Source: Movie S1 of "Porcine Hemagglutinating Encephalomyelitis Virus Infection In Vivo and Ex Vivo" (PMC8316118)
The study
The authors study infection by a pig betacoronavirus, PHEV, in newborn cesarean-derived, colostrum-deprived piglets and in a culture of airway cells. For the culture, cells isolated from the tracheal lining of healthy control piglets about 10 days old are seeded on collagen-coated Transwell inserts and grown as an air-liquid culture.

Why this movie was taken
It is part of the description of the culture before it is used for infection work. It shows tracheal cells after 30 days on Transwells; the caption mentions no virus, so they are presumably uninfected. It is a single-panel, transmitted-light view with no fluorescent marker; grey levels are not a reporter. The paper says cultures were viewed on an Olympus CKX4 microscope, but does not name the microscope for this movie. The frame interval and total duration are not given, and no clock is printed. Scale bar 100 µm. The focus looks different in the first and last frames.

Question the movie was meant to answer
What does the cell layer look like after this time in culture, and what activity, if any, can be seen at its surface?

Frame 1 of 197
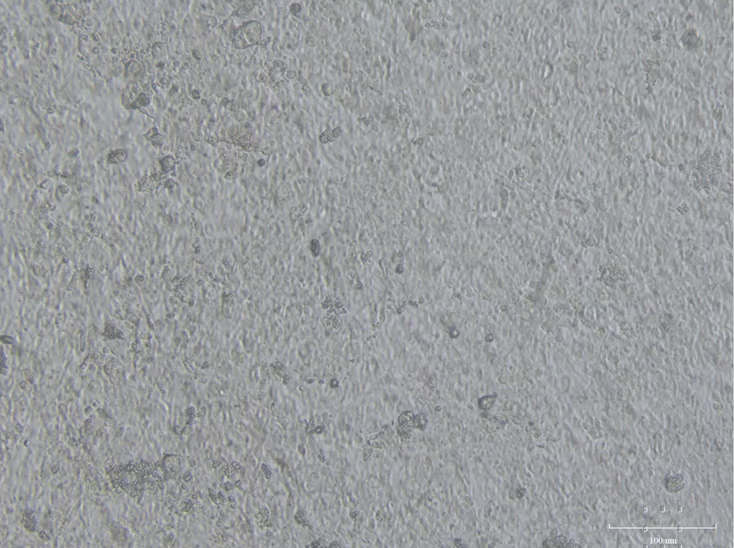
Tracheal epithelial cells from a healthy piglet have had 30 days on a porous collagen-coated insert, fed from below and exposed to air above, to rebuild an airway lining. In airway cultures of this type, basal cells anchor the sheet and renew it, some daughters becoming ciliated cells and others mucus-secreting cells, while tight junctions seal their apical borders. Cilia beating roughly ten times a second then push mucus and trapped particles along, the clearance system an inhaled virus must get past. The movie asks whether this presumably uninfected culture has built such a surface and whether it is active.

The cells appear to have reached confluence: a fine, closely packed texture runs across the field with no obvious bare gaps. Individual cell borders, cilia and cell types cannot be resolved in this unstained view, and some of the grain may come from the insert membrane or the focal plane. Rounded bodies, many about 5–20 µm across, and granular clumps up to about 50 µm lie scattered over the layer; they are probably shed or dying cells and debris, perhaps held in mucus, as expected where an epithelium renews itself without being washed. One still cannot show beating, so local flicker or carried debris would be the evidence to look for next.

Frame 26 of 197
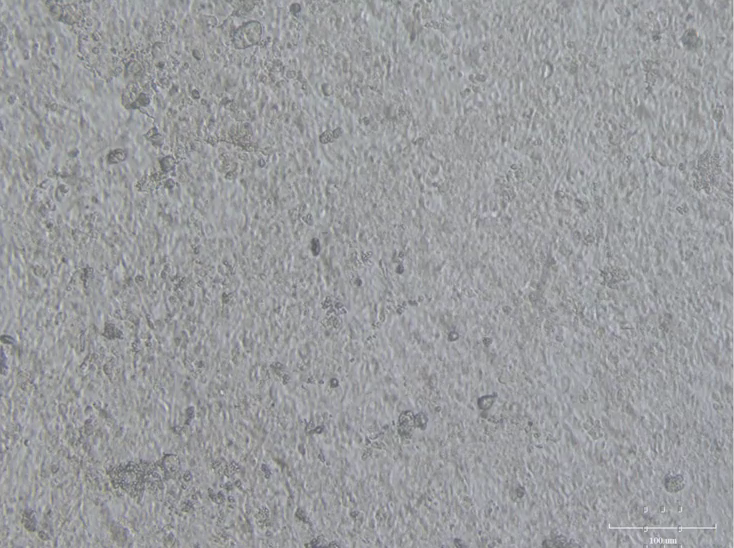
Many small spots on the airway surface are rocking fast and repeatedly in place, which is what beating cilia beneath loosely tethered material would produce. One fragment jerks to and fro by about 2 µm, coming back every third or so new image, and a dark round body of similar size wobbles and changes outline between images. Spots rock with different timing, while the calmer margin near the scale bar hardly changes, so vibration, refocusing or compression would not explain the pattern. Pig tracheal cultures grown in a similar way had cilia on at least half their surface by day 27 [PMC8694173]. Individual cilia are not resolved here, and the image rate is unknown, so no beat frequency can be read.

The clumps, large rounded bodies and strand-linked cluster keep their places, so no mucus stream is carrying them. Most are probably stuck to cells or held in tethered mucus. Two small round bodies do slide, one by about 4 µm and its neighbour by 2–3 µm. The sheet stays continuous, with no gap opening and no cell visibly being shed.

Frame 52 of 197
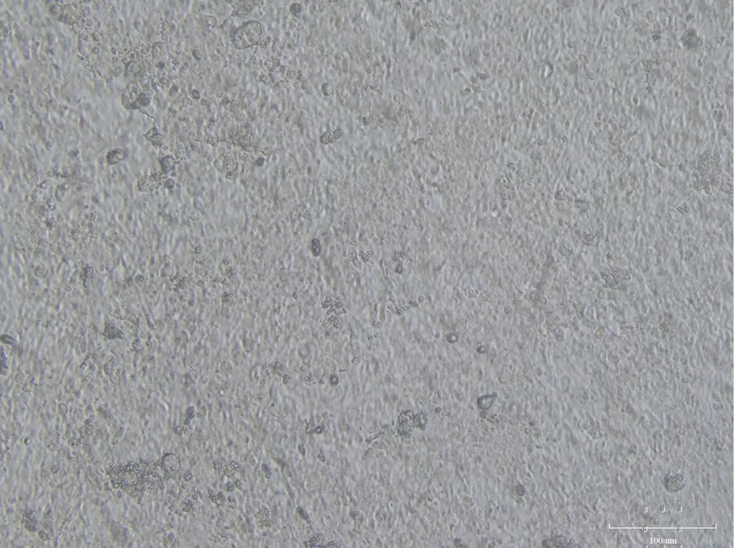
The airway surface carries some loosely held bodies along while others only rock where they sit. A small round body, about 8 µm across and lying just beyond a similar, nearly stationary one, shifts roughly 10 µm. In a separate patch a dark body of similar size travels farther, about 16 µm, fast at first and then slowing as it reaches granular material. The clumps and large cell bodies around both keep their places. Stage drift would have carried everything together, and refocusing alone should not shift single bodies this far sideways.

Fast rocking in place continues across much of the layer, so cilia beating beneath loosely held material are the likely drive, while mucus or adhesion anchors the heavier clumps. The two travellers move on roughly similar bearings but at different rates, and other small bodies between them stay put, so one broad current fits poorly. Small currents in the surface fluid could still add to the motion. The sheet itself remains continuous.

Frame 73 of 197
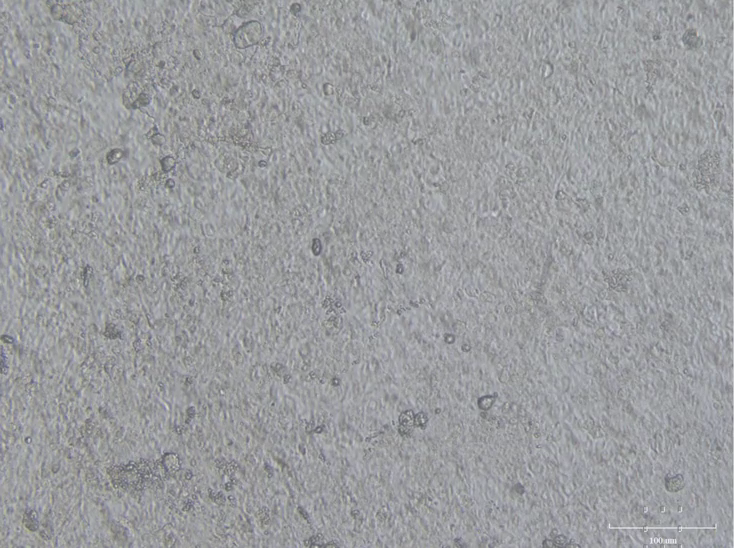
The culture's surface keeps moving locally while its main load stays anchored. The small round body that shifted earlier travels about 15 µm toward its near-stationary neighbour, narrowing their spacing from roughly 30 to 18 µm. It creeps at first and covers most of the distance late in the interval. The neighbour moves only about 2 µm and the large clumps hold still, so something local is pushing a loosely held body.

Fast rocking in place continues around it: one small fragment still cycles over about three new images, and another hops between two positions about 1 µm apart on successive images. Such regular, out-of-step jolts are hard to get from a passive current, so beating cilia, or fluid they stir, are the likely drive. The dark body that crossed to the granular patch has almost stopped there, so transport is patchy as well as local, with no shared direction. Many bodies become paler with sharper rims together, probably through refocusing, so fading alone says little about activity. The epithelium remains continuous.

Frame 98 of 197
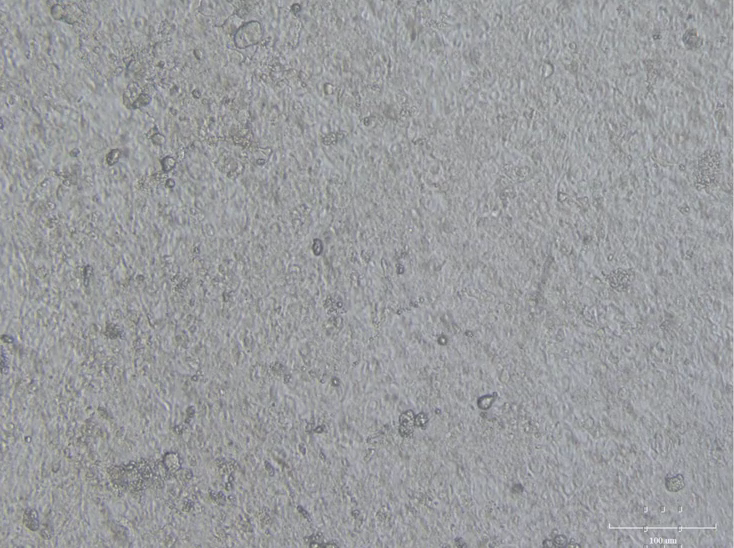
The surface moves loosely held bodies in different directions while its heavier load stays anchored. The small body that had been approaching its neighbour turns through about a right angle and travels some 14 µm past its side, at a fairly steady pace. The neighbour, almost still until now, drifts about 7 µm away on a course roughly 120° from that path, somewhat faster late in the interval. Their spacing widens from about 18 to 26 µm. In the separate patch the body that had stopped by granular material, now probably seen as a pale-centred ring, moves about 7 µm back sideways, so it is turning in the opposite rotational sense.

Turns of opposite sense argue against stage drift or one uniform current. They fit cilia driving small, separate circulations. In human bronchial cultures, cilia drive clockwise and anticlockwise swirls side by side, the smallest only about 10 µm in radius over a few ciliated cells [PMC5799192]. Fast rocking in place also continues, though in fewer places, perhaps because the focus is changing. The epithelium remains continuous.

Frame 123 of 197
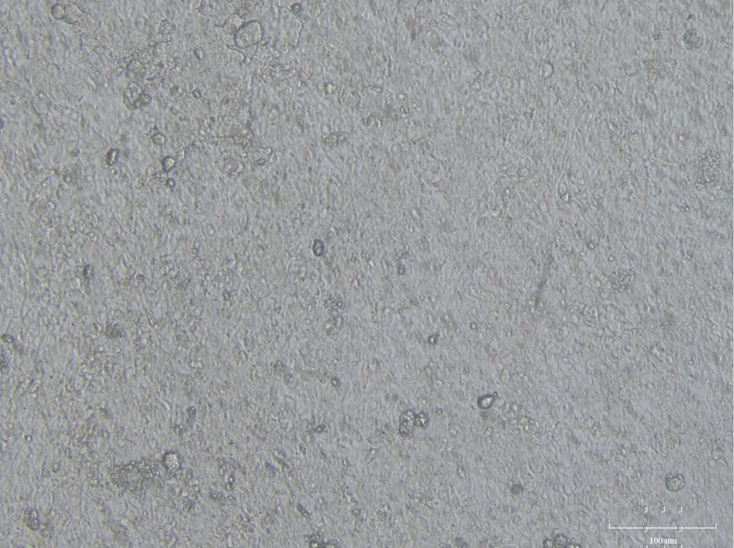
The surface keeps moving its loosely held bodies along separate paths, so the activity is sustained but still not organised clearance. The two small bodies move further apart, their spacing widening from about 26 to 40 µm. The sharper one, once nearly still, covers about 9 µm along a nearly straight path, most of it in the first half. Its paler companion travels a similar distance at somewhat more than a right angle to it and keeps bending the same way as before. A third small body farther off appears to shift about 7 µm in another direction, while the large bodies and clumps stay put.

One large oval body that keeps its place flickers: its rim and centre switch between dark and pale on successive images, probably because it is being tilted from below. Smaller fragments elsewhere go on rocking with their own timing. Anchored material is therefore shaken too, which favours patches of cilia with unaligned beats over a passive eddy. Fine strands around the large rounded bodies look clearer, partly through refocusing. They may be mucus tethering the heavier load. The epithelium remains continuous.

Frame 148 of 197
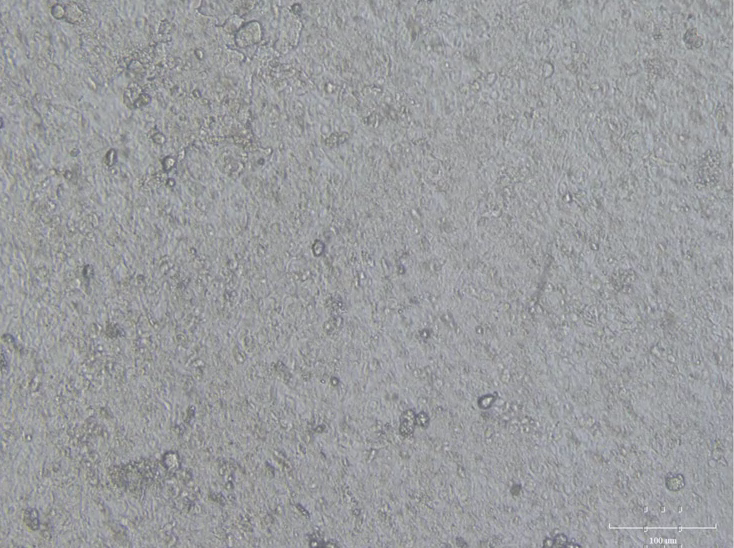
The loosely held bodies on the surface are still moving, and two now travel in nearly opposite directions. The sharper body covers about 9 µm, bending gently from its earlier course. Its small companion follows about 9 µm of path but ends only some 7 µm away, because it slides outward and then turns sharply back. Their spacing widens from about 40 to 51 µm and the line between them swings by roughly 15°. Both are curving in the same rotational sense, each on its own arc. Because they separate as well as turn, one closed swirl around a point between them fits less well than neighbouring circulations driven by separate patches of cilia. An irregular passive current is still possible for this slow drift.

Fast rocking in place is weaker over most of the layer than at the start, perhaps because the focus has moved, yet it persists in the same fragment as before and begins in another beside the granular clump. The third moving body shifts only about 4 µm, and the larger bodies and clumps remain anchored. The epithelium stays continuous, with no shared clearance direction.

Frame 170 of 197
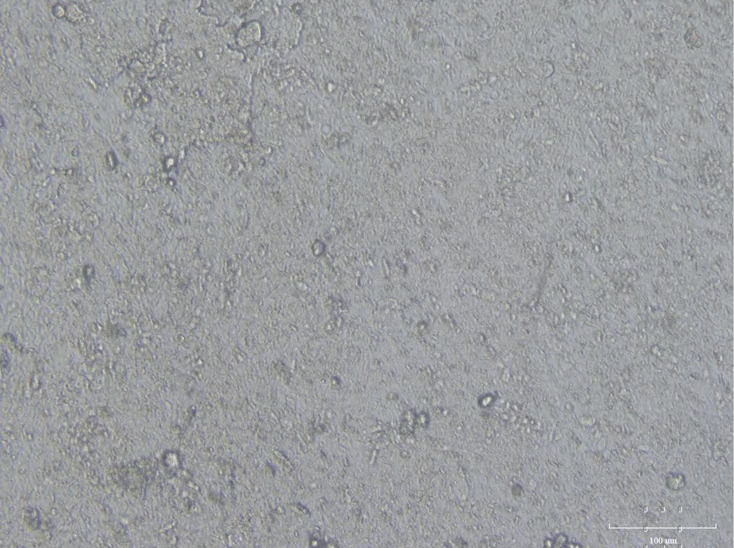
The surface is still moving its loosely held bodies, but the best-defined one is slowing. It drifts about 7 µm, mostly in the first half of the interval, then barely advances. A patch of cilia may be pushing it less effectively, or mucus may be gripping it more firmly; a weakening passive current would look similar. Its small companion fades but can still be followed, moving about 7 µm the opposite way, so their spacing widens from about 51 to 57 µm. The companion has now bent round almost to where it lay much earlier, nearly closing a loop about 20 by 25 µm. Another pale body, between the oval body and a granular clump, slides about 8 µm and changes from a ring to an elongated outline, as if starting to tumble.

Slow transport is uneven and fast rocking continues at scattered spots, with no shared clearance direction developing. Short rod-like features and strands near the clumps sharpen in place across much of the layer, so refocusing explains them better than new mucus or emerging cilia. The heavy clumps stay anchored and the epithelium remains continuous.

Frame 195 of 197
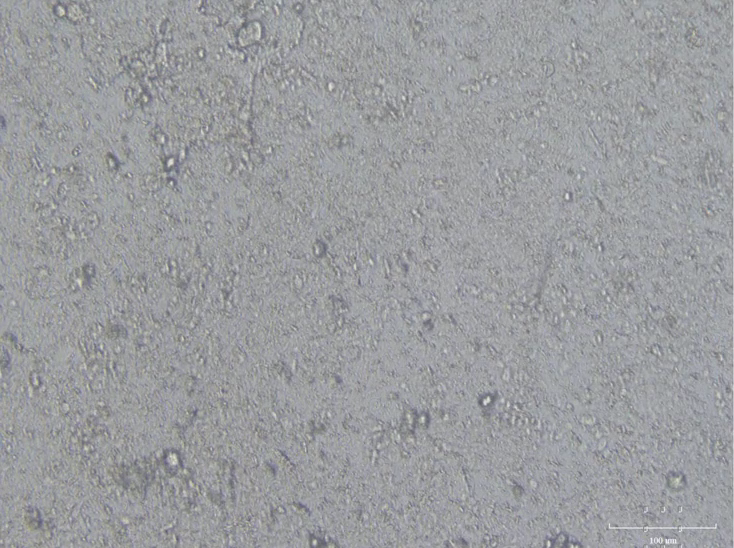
The surface keeps turning and nudging loosely held material, and it ends without organised clearance. The pale body that had begun to tumble narrows to a thin rod about 11 µm long, seen edge-on, then opens again into a rounded face. Refocusing would not rotate an outline this way, so it is probably a flattened cell or fragment being rolled by fluid or cilia beneath it. The sharper body followed earlier creeps about 5–6 µm, now bending back on its course. Its companion slides about 8 µm more in the first half, reaching a strand, then becomes a dim smudge that may drift back a similar distance. Fragments elsewhere still change shape between successive images, so the fast rocking has not stopped.

Rod-like features and the rims of many bodies soften together, a focus change rather than loss of surface structures. No gap opens and no cell visibly detaches. Over the whole movie this 30-day culture appears confluent, with fast, local, out-of-step rocking and small curving drifts on its surface. That is good evidence of beating cilia, although single cilia are never resolved.

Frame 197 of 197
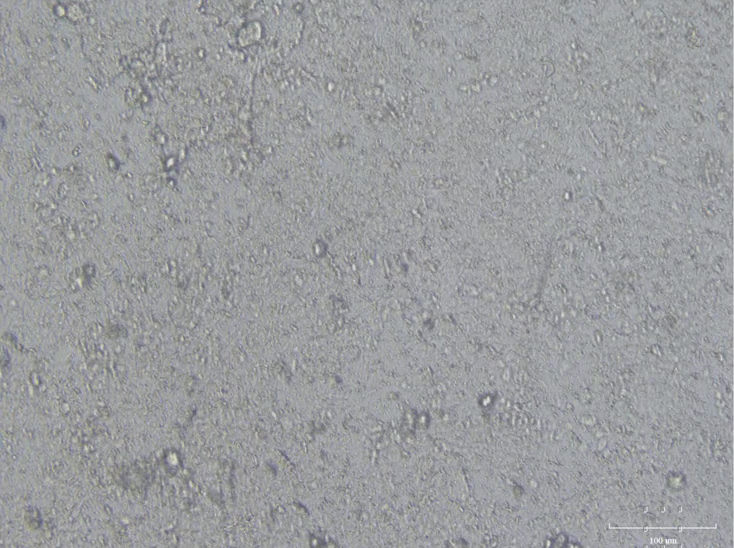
The airway surface does not visibly carry anything over these last frames. The clumps, the large rounded bodies and the strand-linked cluster keep their places, and the small central body shows no clear further travel. Its centre looks duller in the final frame, but the fine grain across the layer changes at the same moment, probably from video compression, so neither change can be read as tilting or as ciliary flicker.

Only one new image falls in this interval, so it cannot show whether the rocking or the slow drift has stopped. The movie therefore ends on an apparently confluent, continuous layer that holds its heavier load, probably by adhesion or mucus. The repeated rocking of small bodies in place, out of step from spot to spot, remains the best evidence that cilia are beating. The curving drifts of a few bodies fit poorly aligned patches of them, although passive fluid currents may contribute to those drifts. Directed mucus clearance was never seen.

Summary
In an airway epithelium, ciliated cells beat to move fluid and mucus, secretory cells supply the mucus, and basal cells renew the sheet. This 30-day piglet tracheal culture appears confluent throughout, with no gap opening and no cell visibly detaching. Its heavier clumps and large rounded bodies, probably shed cells and debris, stay essentially in place from frame 1 to 197, presumably held by adhesion or mucus.

Two kinds of motion run on top of this. From the first interval, many small bodies rock or flicker in place by about 1–2 µm, often returning every second or third new image, each spot with its own timing. A few loosely held bodies also drift. One shifts about 10 µm by frame 52, approaches a nearly still neighbour by frame 73, then turns past its side by frame 98. The neighbour then moves off too, and they separate through frame 170. Another dark body crosses about 16 µm between frames 26 and 52. Such local, out-of-step motion rules out simple stage drift and points to beating cilia that are poorly aligned across the layer. A progressive focus change accounts for much of the altered texture. Real speeds and beat rates are unknown because no clock is given and about half the frames repeat the previous image.

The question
After 30 days the cells form an apparently continuous layer carrying rounded bodies, granular clumps and strand-like material, visible in all frames. Individual cell borders, cell types and single cilia cannot be identified, and a transmitted-light view cannot prove that the seal between cells is intact.

Surface activity is clear. The best evidence is the fast rocking in place, present from the start and strongest before frame 73; a large oval body switching between dark and pale around frames 100–120 is an example. Passive currents, refocusing or compression would not readily give repeated motion with different timing at separate spots and almost none at a quiet margin. This fits similar pig tracheal cultures, which had cilia on at least half their surface by day 27 [PMC8694173]. The beat frequency and the ciliated fraction cannot be measured here. Directed mucus clearance is not seen in any interval.

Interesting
First, drifting bodies follow curves. One small body nearly closes a loop about 20 by 25 µm by frame 170, its neighbour bends in the same sense, and the dark body in a separate patch appears to turn the other way. In human bronchial cultures, cilia drive swirls of either sense, the smallest about 10 µm in radius [PMC5799192]. Confidence is moderate for the loop and lower for the dark body, whose look changes with focus. Tracer beads, before and after cilia are stopped, would test it.

Second, a flattened body tumbles: it is a ring near frame 165, a thin edge-on rod about 11 µm long near 185, and rounded again by 195. It may be a shed cell or fragment rolled by surface flow. Confidence is moderate that it turns, low on what it is. Fixed-focus imaging with a membrane stain would help.

Third, small bodies move while neighbouring heavy clumps stay put, so retention may depend on size or mucus attachment. The immobility is well supported, its cause is not. Gentle washing or a mucus-loosening agent, followed by the same tracking, would separate mucus tethering from adhesion to cells.

